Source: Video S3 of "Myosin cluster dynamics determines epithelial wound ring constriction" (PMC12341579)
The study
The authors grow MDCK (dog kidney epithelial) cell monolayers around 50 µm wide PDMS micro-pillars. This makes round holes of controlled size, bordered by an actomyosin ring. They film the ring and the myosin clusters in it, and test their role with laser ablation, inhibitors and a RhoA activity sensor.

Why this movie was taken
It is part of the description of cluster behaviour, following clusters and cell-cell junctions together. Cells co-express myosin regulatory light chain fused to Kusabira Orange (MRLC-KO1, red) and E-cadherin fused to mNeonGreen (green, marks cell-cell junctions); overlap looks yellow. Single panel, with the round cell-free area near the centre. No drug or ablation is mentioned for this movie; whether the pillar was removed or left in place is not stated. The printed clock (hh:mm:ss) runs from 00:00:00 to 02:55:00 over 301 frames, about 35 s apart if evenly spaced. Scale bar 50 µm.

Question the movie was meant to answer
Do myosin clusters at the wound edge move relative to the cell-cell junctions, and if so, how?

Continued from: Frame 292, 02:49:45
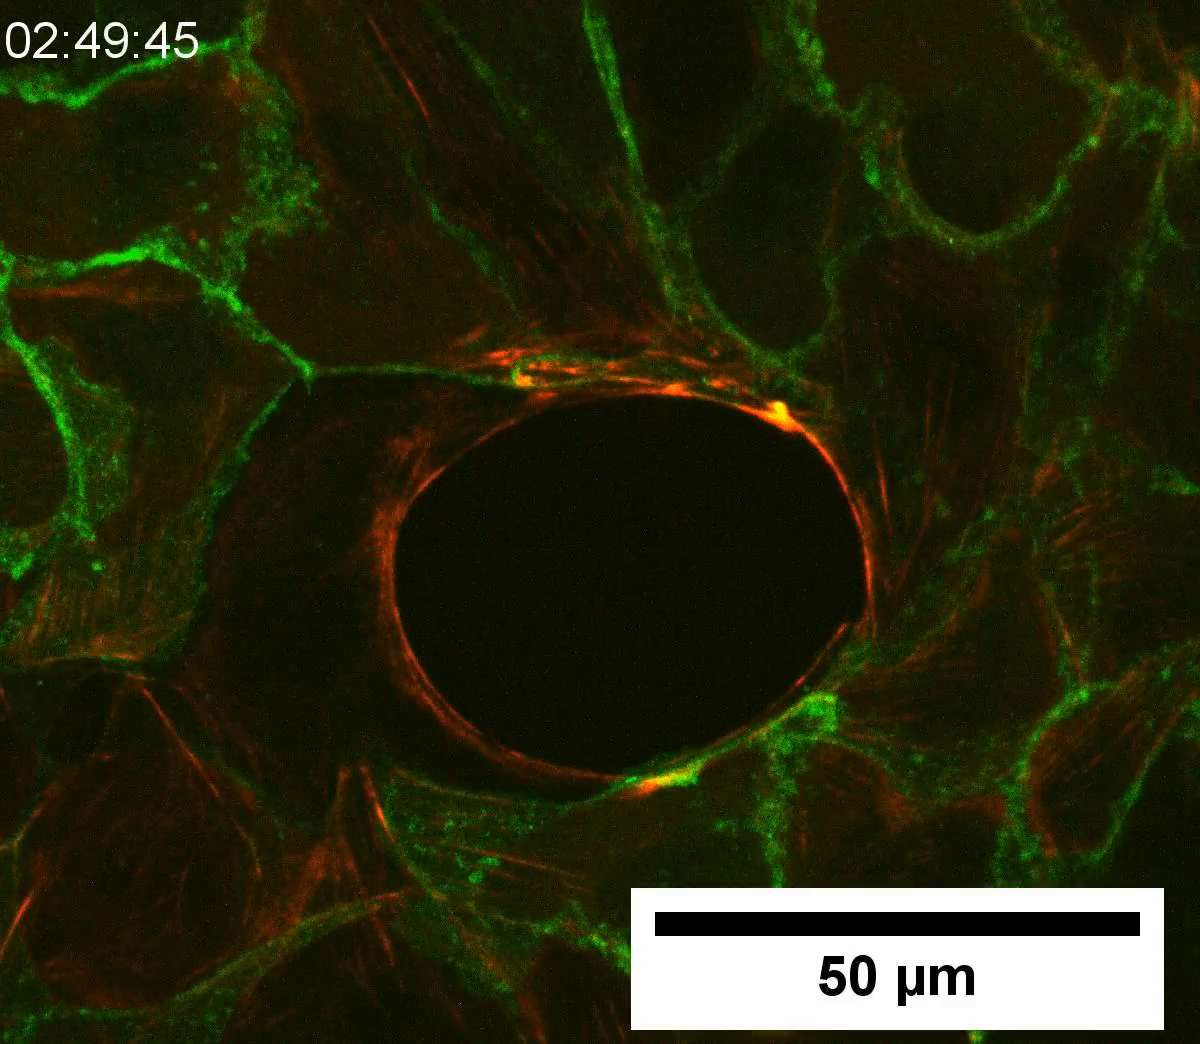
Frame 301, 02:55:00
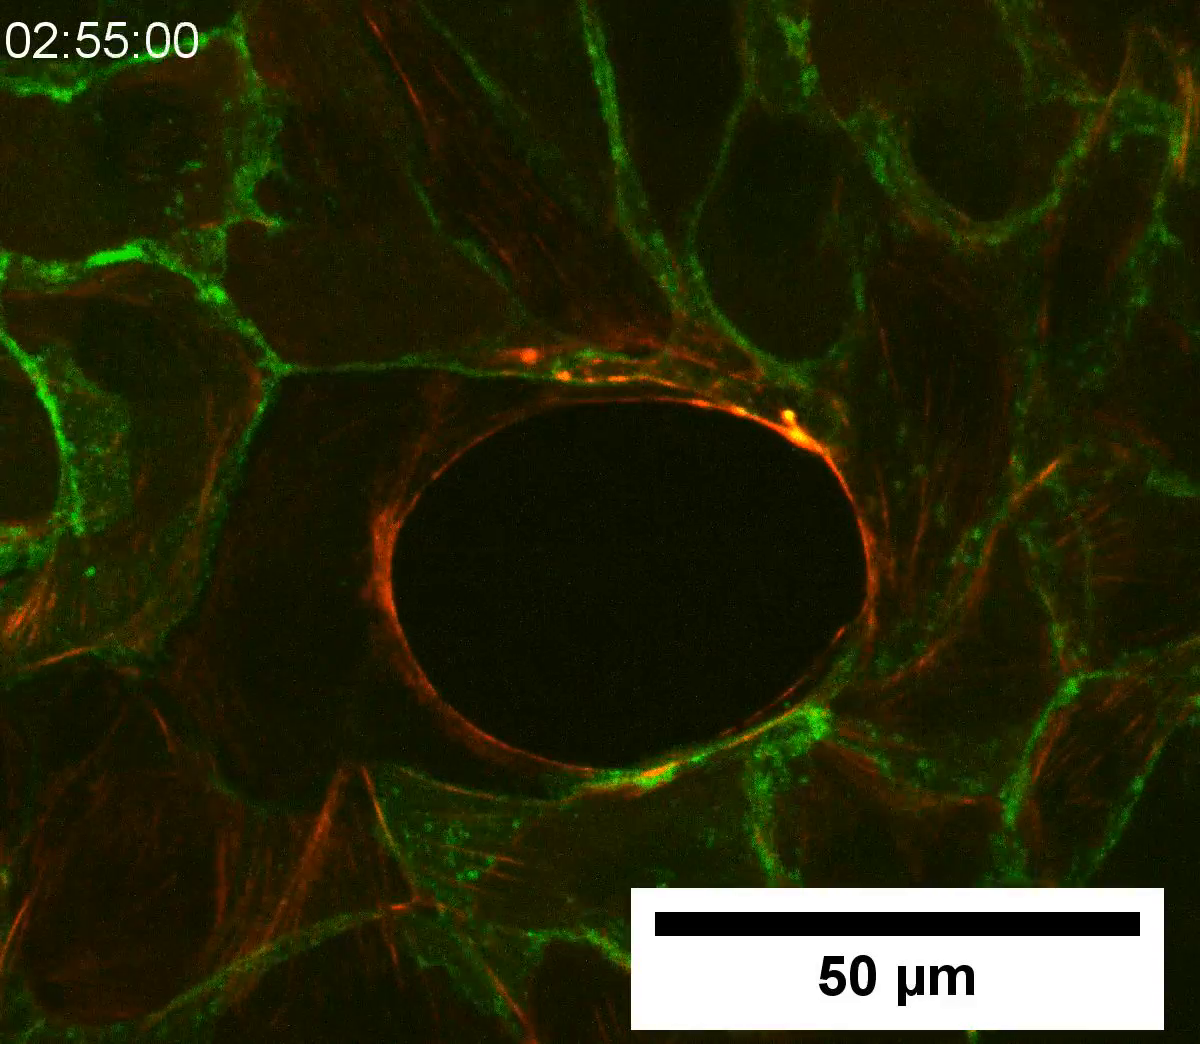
The squeezed top cell is still withdrawing as its neighbours extend the contact behind it. The retracting tip moves about 4 µm clockwise while the contact's far end shifts about 3 µm the other way, lengthening it from roughly 22 to 29 µm. Some myosin II persists at the tip. The E-cadherin-poor accumulation it had drawn level with fades, and a compact focus condenses late just behind the tip, so the retracting E-cadherin edge has passed this site. Because the focus lies just outside the new contact, probably in the cell above, this need not be a cluster crossing its own cell's junction.

On the ring, the left cell's small myosin bump slides about 4 µm toward the joined myosin-E-cadherin cluster, then spreads into a streak. The cluster stretches as its body moves 2-3 µm clockwise, leaving a knob behind on the side away from the hole, probably under opposing pulls.

The hole loses about 1 µm in height without closing overall. Myosin bundles align with contacts to its right, suggesting continued neighbour tension.

Overall, clusters travel with junctions, or junctions and clusters approach each other as the cortex between shortens; I saw no clear crossing on the ring.

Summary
MDCK cells around the hole share a myosin II-rich ring, divided into cell segments by E-cadherin junctions. The ring mainly redistributed its margin between cells and did not close the hole. Apparent myosin loss up to 00:12:15 was mostly focal drift. From about 00:23 to 00:44, E-cadherin contacts and dense myosin at the top left drew together from both sides into one nearly stationary cluster, while neighbours pulled from behind. From about 00:52:30 to 01:26:55 the left- and right-hand junctions then converged on this cluster, so the cells between them lost nearly all their margin. The cluster then travelled clockwise with E-cadherin, roughly 30 µm from 00:52:30 to the end apart from a 3 µm reversal, as the segment ahead of it shortened. After 02:27:35 a squeezed cell at the top withdrew and its neighbours extended a contact behind it. Comparing first and last frames, the opening kept its width of about 48 µm but fell from about 44 to 38 µm in height, a net area loss of about 12%. The area was smallest at about 01:19, nearly 30% below the start, and then partly recovered. Holes held by pillars in this study stay round and constant in size, so this shape change suggests that no pillar was holding this margin.

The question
Partly answered: clusters and junctions do move relative to one another, but I saw no cluster clearly cross a junction on the ring. Three behaviours appear. Junctions converged on a slower cluster as the cortex between them shortened (00:23:20 to 00:44:20 for the top contacts, then to 01:26:55 for the left- and right-hand junctions). Once joined, myosin and E-cadherin travelled together (01:26:55 to 02:05:25, and again to 02:55:00). An E-cadherin-poorer myosin node and the joined cluster approached each other, halving the gap (02:05:25 to 02:27:35). Behind the ring, a retracting E-cadherin tip overtook a nearly stationary myosin accumulation, which probably lay in the neighbouring cell. Shortening cortex is my inferred cause. Focal drift, sliding junctions and merging signals limit tracking, so crossing by small or short-lived clusters remains possible.

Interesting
1. Successive contacts converged on one cluster, cells between them lost nearly all their margin, and a squeezed cell then withdrew as its neighbours' contact grew to about 29 µm. Rings may shed member cells by neighbour exchange, with little closure. Fairly sure of the convergence, less of cell identities and mechanism; test with mosaic membrane labels and z-stacks, or by ablating the cluster.

2. At the lower right, ring segments repeatedly separated into offset strands and rejoined without obvious recoil (00:52:30, 01:26:55, late frames). Overlapping cells might keep tension continuous while segments slip. Moderately sure; test with 3D imaging of labelled actin and laser cuts on either side of the step.

3. Behind the ring, myosin formed an aster, then a bundle (00:52:30 to 01:26:55), while nearby contacts shifted. Such structures could compete with the ring's pull, though they may simply be remodelled basal fibres. Unsure; test by traction microscopy, a RhoA sensor, or local inhibition while measuring margin movement.

